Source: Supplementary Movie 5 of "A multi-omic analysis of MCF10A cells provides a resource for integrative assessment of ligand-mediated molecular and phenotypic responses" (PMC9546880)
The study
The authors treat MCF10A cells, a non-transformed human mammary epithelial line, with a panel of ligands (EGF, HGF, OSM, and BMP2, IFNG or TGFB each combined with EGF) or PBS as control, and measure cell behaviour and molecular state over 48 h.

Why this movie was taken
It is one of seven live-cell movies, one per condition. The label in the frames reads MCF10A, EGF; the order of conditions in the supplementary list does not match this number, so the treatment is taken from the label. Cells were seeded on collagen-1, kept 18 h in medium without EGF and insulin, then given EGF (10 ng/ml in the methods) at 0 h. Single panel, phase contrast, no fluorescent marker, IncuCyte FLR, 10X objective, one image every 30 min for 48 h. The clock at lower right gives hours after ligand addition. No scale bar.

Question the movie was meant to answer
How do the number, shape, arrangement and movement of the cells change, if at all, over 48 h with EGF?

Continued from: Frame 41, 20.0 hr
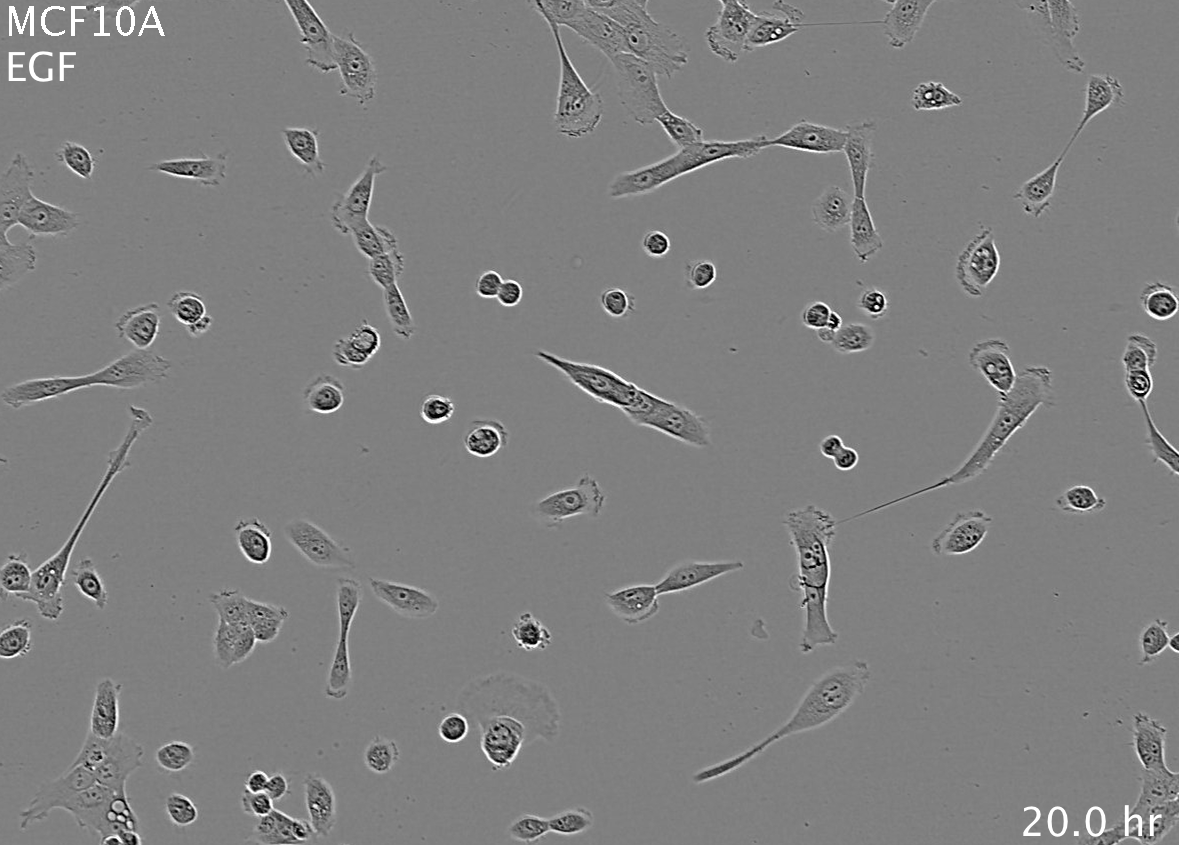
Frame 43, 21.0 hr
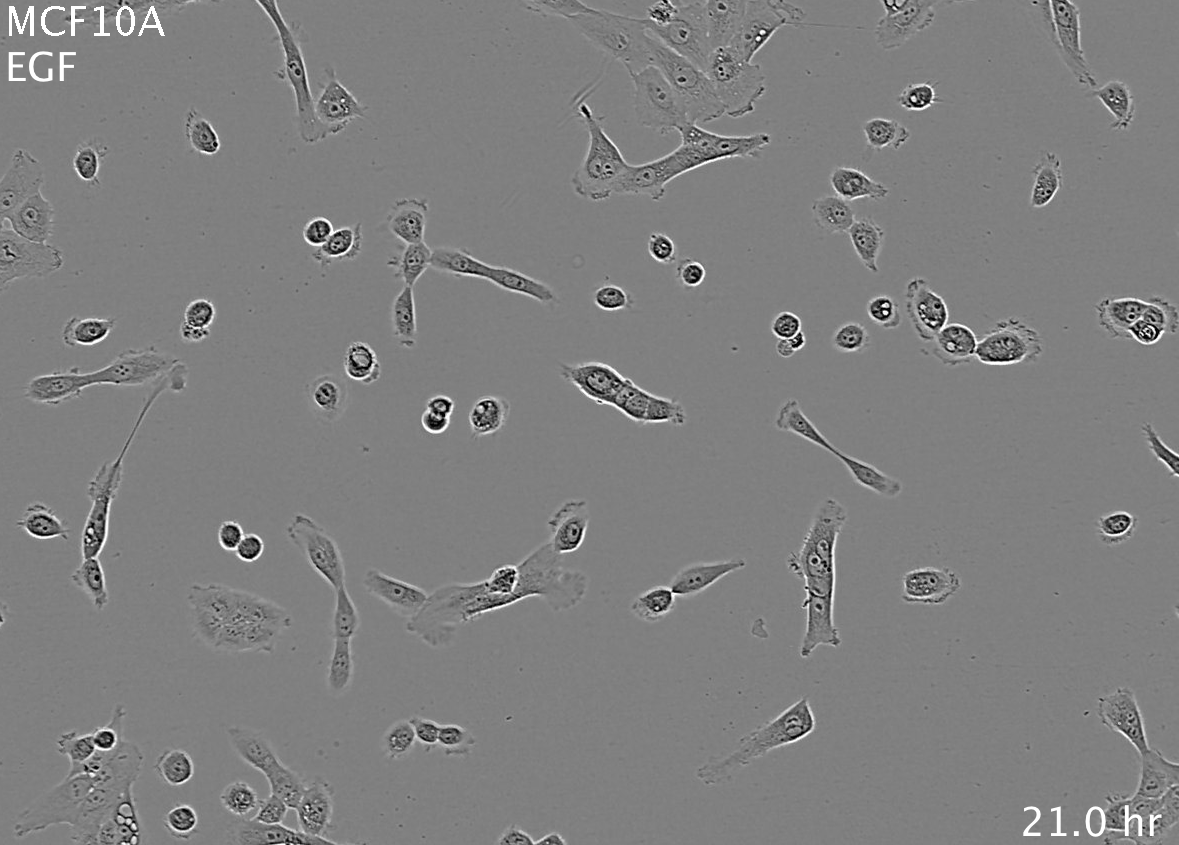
EGF-treated cells continue to divide, and daughters now readily join established cells. The pair left of centre regrips within 30 min and by 21 h meets the nearby chain; another, beside the former fan-shaped cell, divides by 20.5 h and joins a neighbour by 21 h. The cell above the flat three-cell group is round at 20.5 h and a doublet by 21 h. The isolated round cell that has hardly moved since 0 h also becomes two-lobed by 20.5–21 h, so it was probably alive and can divide while poorly spread. Respreading probably reflects integrin adhesion rebuilding after mitosis, with cadherins securing new contacts.

Traction still breaks weak links: the upper chain loses its right arm, the upper-right tether parts, and both sets of released cells shorten. The lower central island's thread has gone by 20.5 h, and the freed cell contracts into a compact three-cell cluster, so recoil can also bring cells together.

The three-cell group flattens into a cohesive disc. The fan-shaped cell extends opposing lamellae toward neighbours with a vesicular, blebbed body against it. That body matches the isolated vesicular cell nearby at 20 h and is possibly dying; engulfment is not shown.

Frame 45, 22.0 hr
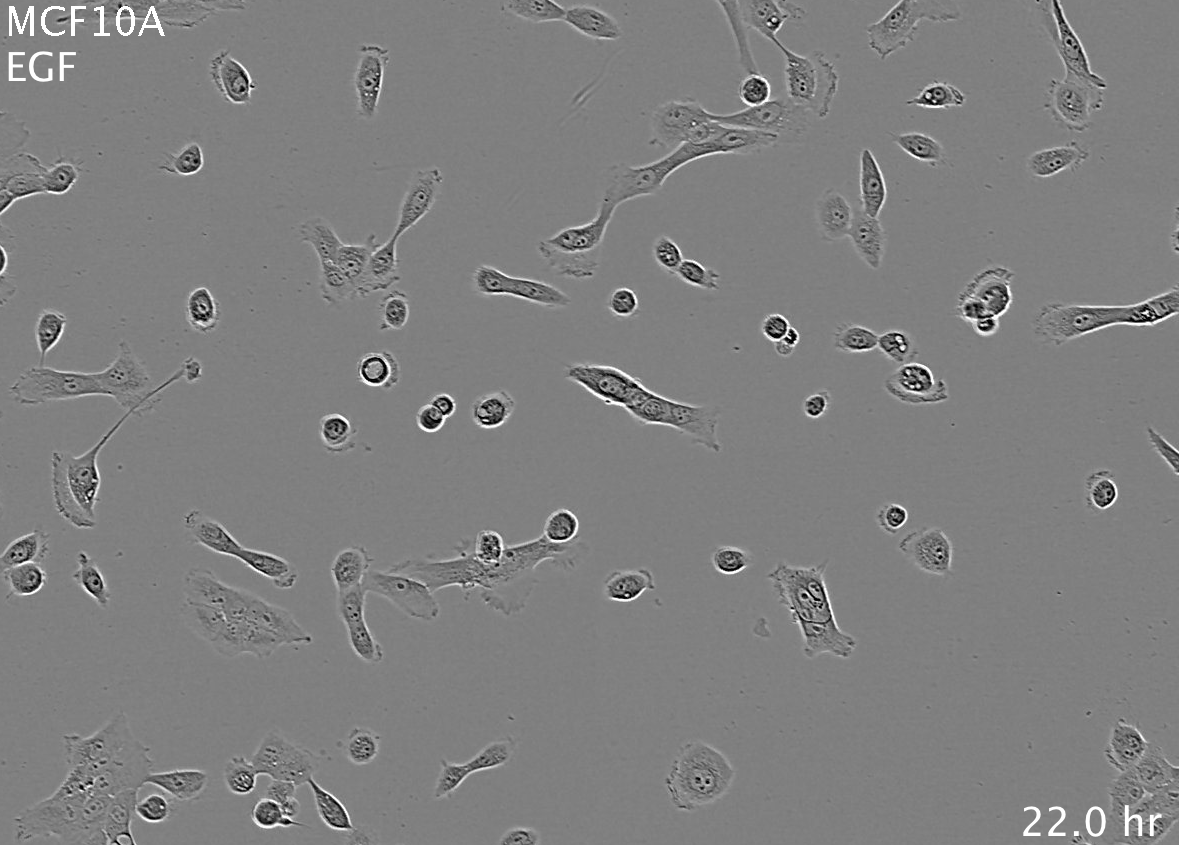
EGF-treated cells keep cycling between pulling apart and regripping. The tethered spindle pair right of centre breaks within 30 min and both cells recoil outward into compact singles, probably because the link, not the leading adhesions, failed under actomyosin tension. In the upper left, the chain loses its right-hand pair, while its remaining cells gain the nearby doublet and form an island by 22 h.

Division also continues. The round pair above the flat disc respreads by 21.5 h and draws out into joined spindles by 22 h, as daughters would. In the right-hand cluster, two small round cells appear by 21.5 h beside a spread neighbour, probably a division. One cell at the end of the fan-shaped sheet rounds at 22 h, possibly entering mitosis.

Rounding alone remains weak evidence: the polarised migrant near the bottom contracts by 21.5 h, then flattens undivided into a disc. On the left, a compact cell carrying a vesicular clump can pass for a doublet but is a single oval cell at 22 h. The doublet from the stationary round cell stays two-lobed yet does not flatten, unlike other daughters, so its division may be slow or incomplete.

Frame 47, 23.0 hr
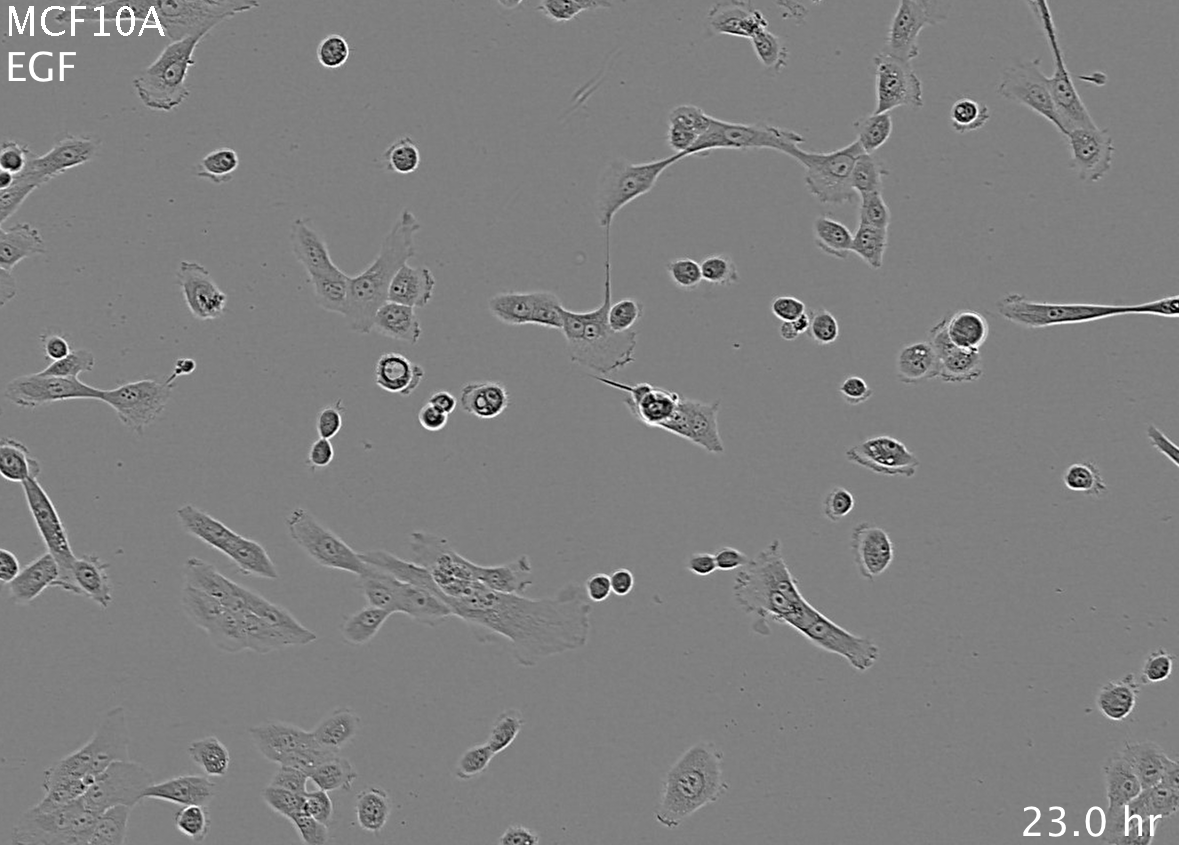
EGF-treated cells now divide in a burst, showing how brief mitotic rounding is. Three compact singles, one at left of centre and two flanking the gap between the fan-shaped sheet and the flat right-hand pair, are round at 22.5 h and paired by 23 h. The upper-right spindle becomes a round pair by 22.5 h; its daughters respread by 23 h within a file of cells joined to the upper chain. The round cell on the fan-shaped sheet probably also divided: a round pair sits there at 22.5 h and flattens into the sheet, supporting my earlier suspicion. Four round cells in the lower-left cluster likewise flatten, so proliferation now feeds islands.

Traction remains strong. The long tail at left detaches, leaving a knob on the flat pair, while the upper chain's lowest cell joins the nearby pair but stretches its link into a tether. In the central trio, the leading cell rounds and darkens abruptly, trailing a spike; recoil, mitosis and death all remain possible. The lower disc-shaped cell elongates again without dividing.

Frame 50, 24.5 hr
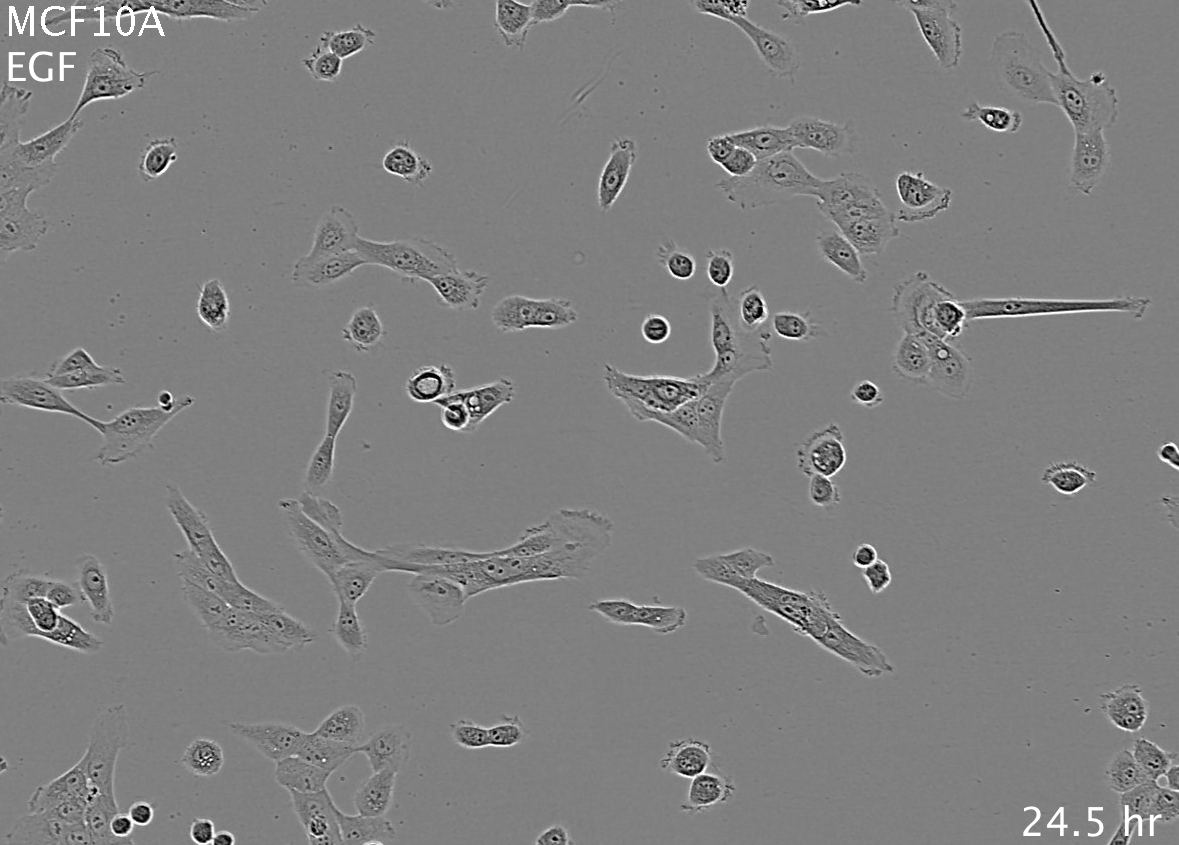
EGF-treated cells now show a nearly complete division by a well-spread migrant: the disc-shaped cell near the bottom, which had contracted and flattened without dividing, is round with a dark central bar at 23.5 h, probably a metaphase plate, and two ruffled daughters are regripping the collagen by 24.5 h. A round cell above the central trio shows a similar bar at 24.5 h. An oval cell right of centre gives way to a compact round pair, probably another division.

Earlier daughters differ in fate. One pair beside the fan-shaped sheet becomes joined spindles, while the other respreads and apparently joins the flat right-hand pair. Another pair is linked only by a thread at 23.5 h, then separates, consistent with a late cytokinetic bridge being severed.

The rounded trio cell respreads, so recoil now fits better than death. The upper chain's tether snaps, freeing a spindle cell, while the fan-shaped sheet narrows into joined, elongated cells, keeping its contacts as it migrates.

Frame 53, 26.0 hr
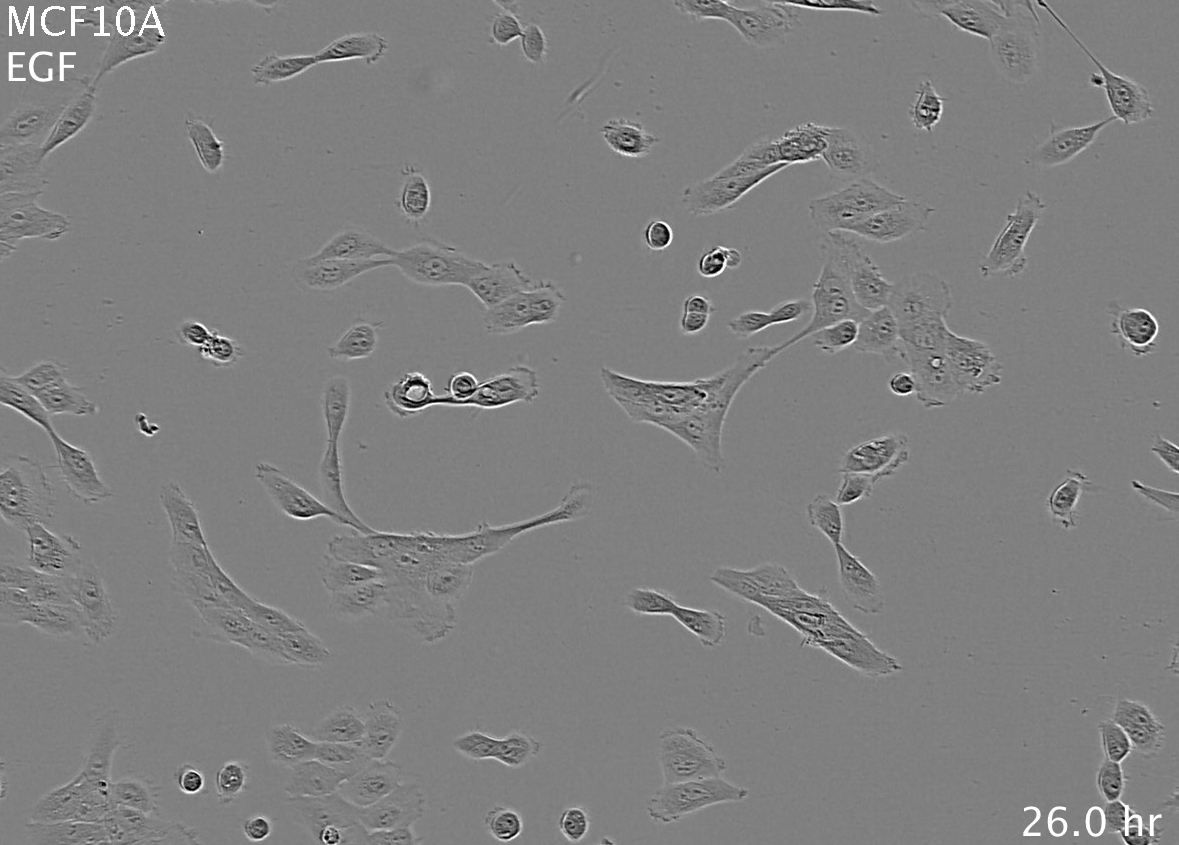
EGF-treated cells confirm that the dark bars mark division: the barred cell above the central trio splits into two within 30 min. Another barred cell at the upper edge, seen at 25.5 h, is a pair by 26 h, and a left-hand single rounds at 25 h, divides by 25.5 h and is ruffling again at 26 h. The disc-shaped cell's daughters flatten but stay in contact, so division can found a group directly.

Islands also grow by recruitment. The uppermost trio cell migrates right, stretching its link, while nearby compact singles spread into the gap; together they build a continuous sheet with the right-hand island by 26 h. Lamellae probably meet and cadherins then engage.

That island sheds its long spindle by 25.5 h, which recoils into a round cell within 30 min, a clear case of contraction rather than mitosis. The upper chain splits in two. The knob on the left-hand pair detaches as a small fragment, probably a remnant of a dead cell or torn-off cytoplasm.

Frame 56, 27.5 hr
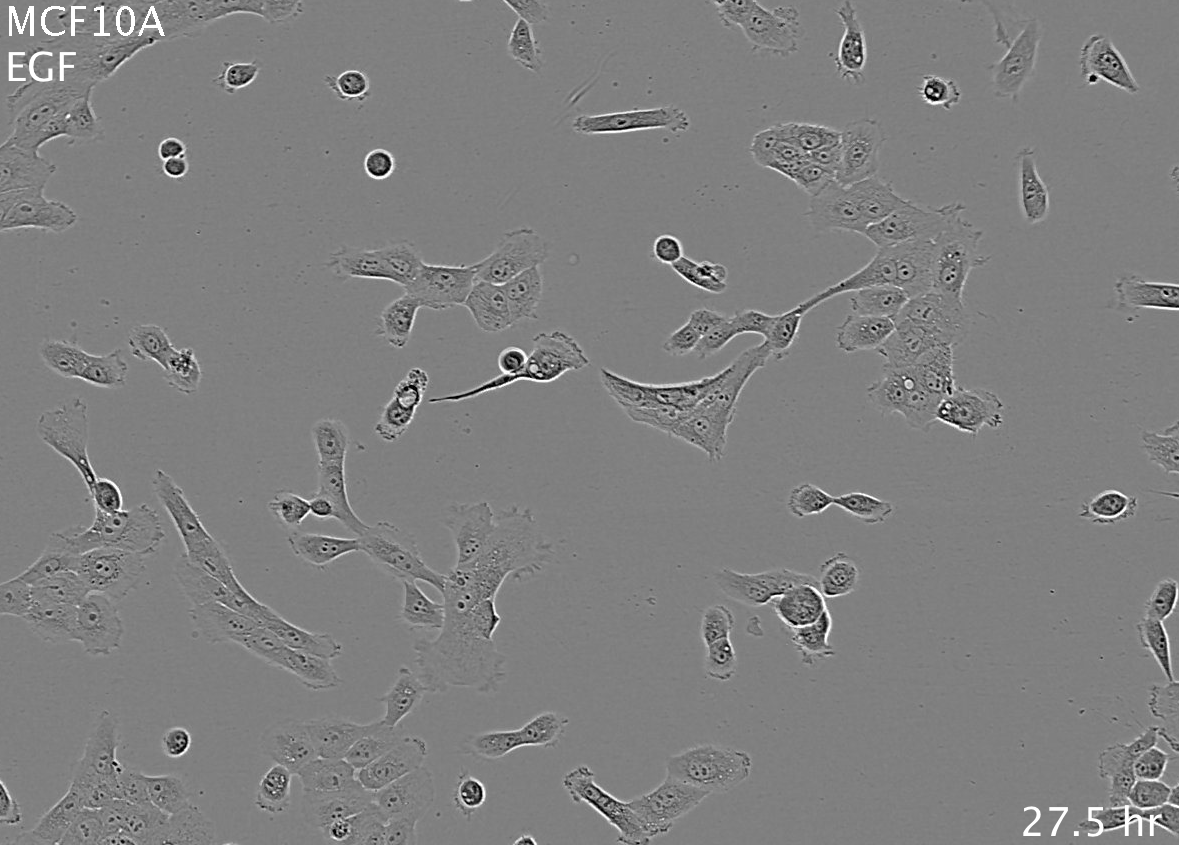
Division and contact formation are now building islands faster than traction dismantles them. A single in the upper left rounds by 27 h and is a tight pair by 27.5 h; a cell just left of the former fan-shaped sheet does the same. To the left of the right-hand island, a round doublet regrips by 26.5 h and joins neighbouring spindles by 27 h, extending a bridge toward the central sheet. The file above that island contracts, apparently divides at 26.5 h, and flattens into a cohesive cluster against it.

The former fan-shaped sheet changes its mode of migration: its long right arm shortens and spreads into broad lamellae, probably as Rac-driven protrusion overtakes rear tension. In the lower central island, one cell swells at 26.5 h, a round pair sits there at 27 h, and by 27.5 h a much larger smooth sphere has rounded up beside them, probably a single big cell losing its grip or entering mitosis.

Weak links still fail. The upper-left spindle pair snaps and recoils; the tailed upper-right cell pulls its tail in; a vacuolated cell at centre-left breaks free. One round single right of centre stays round throughout, too long for the fast mitoses seen here, so it is probably poorly attached or arrested.

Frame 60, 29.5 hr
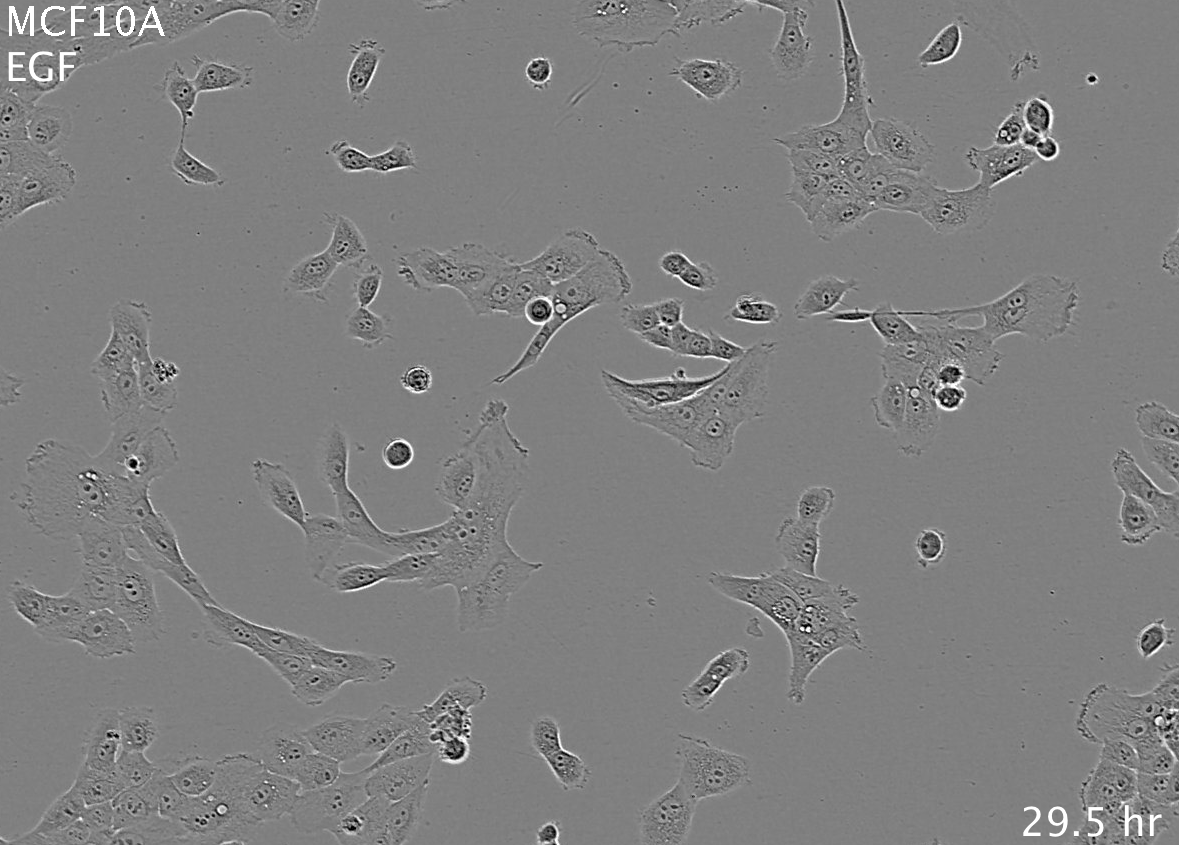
EGF-treated cells now reorganise their islands: leaders tear some contacts while neighbours build others. The right-hand island loses its bridge to the central trio by 28.5 h, then splits as the link between its halves thins to a thread at 29 h and parts by 29.5 h. Meanwhile its upper half gains a long spindle from above, and the left-hand file fuses with the left-edge island, probably through cadherins.

Division continues inside this movement, even in an unusually large cell. The big sphere in the lower central island carries a dark central bar at 28 h, probably a metaphase plate, is cleaved into two bodies by 28.5 h, and its daughters flatten into the group by 29 h. The right-hand island's protruding cell becomes a spindle, rounds by 29 h and is a doublet by 29.5 h. The lowest cell of the upper central chain detaches, rounds by 28 h and divides by 28.5 h. The round single just right of centre, which I called poorly attached or arrested, pinches at 28 h and is a respreading pair by 28.5 h, so it was only delayed.

At the lower-left island's edge, recoiling cells pile into a vesicular, blebbed clump, possibly dying.

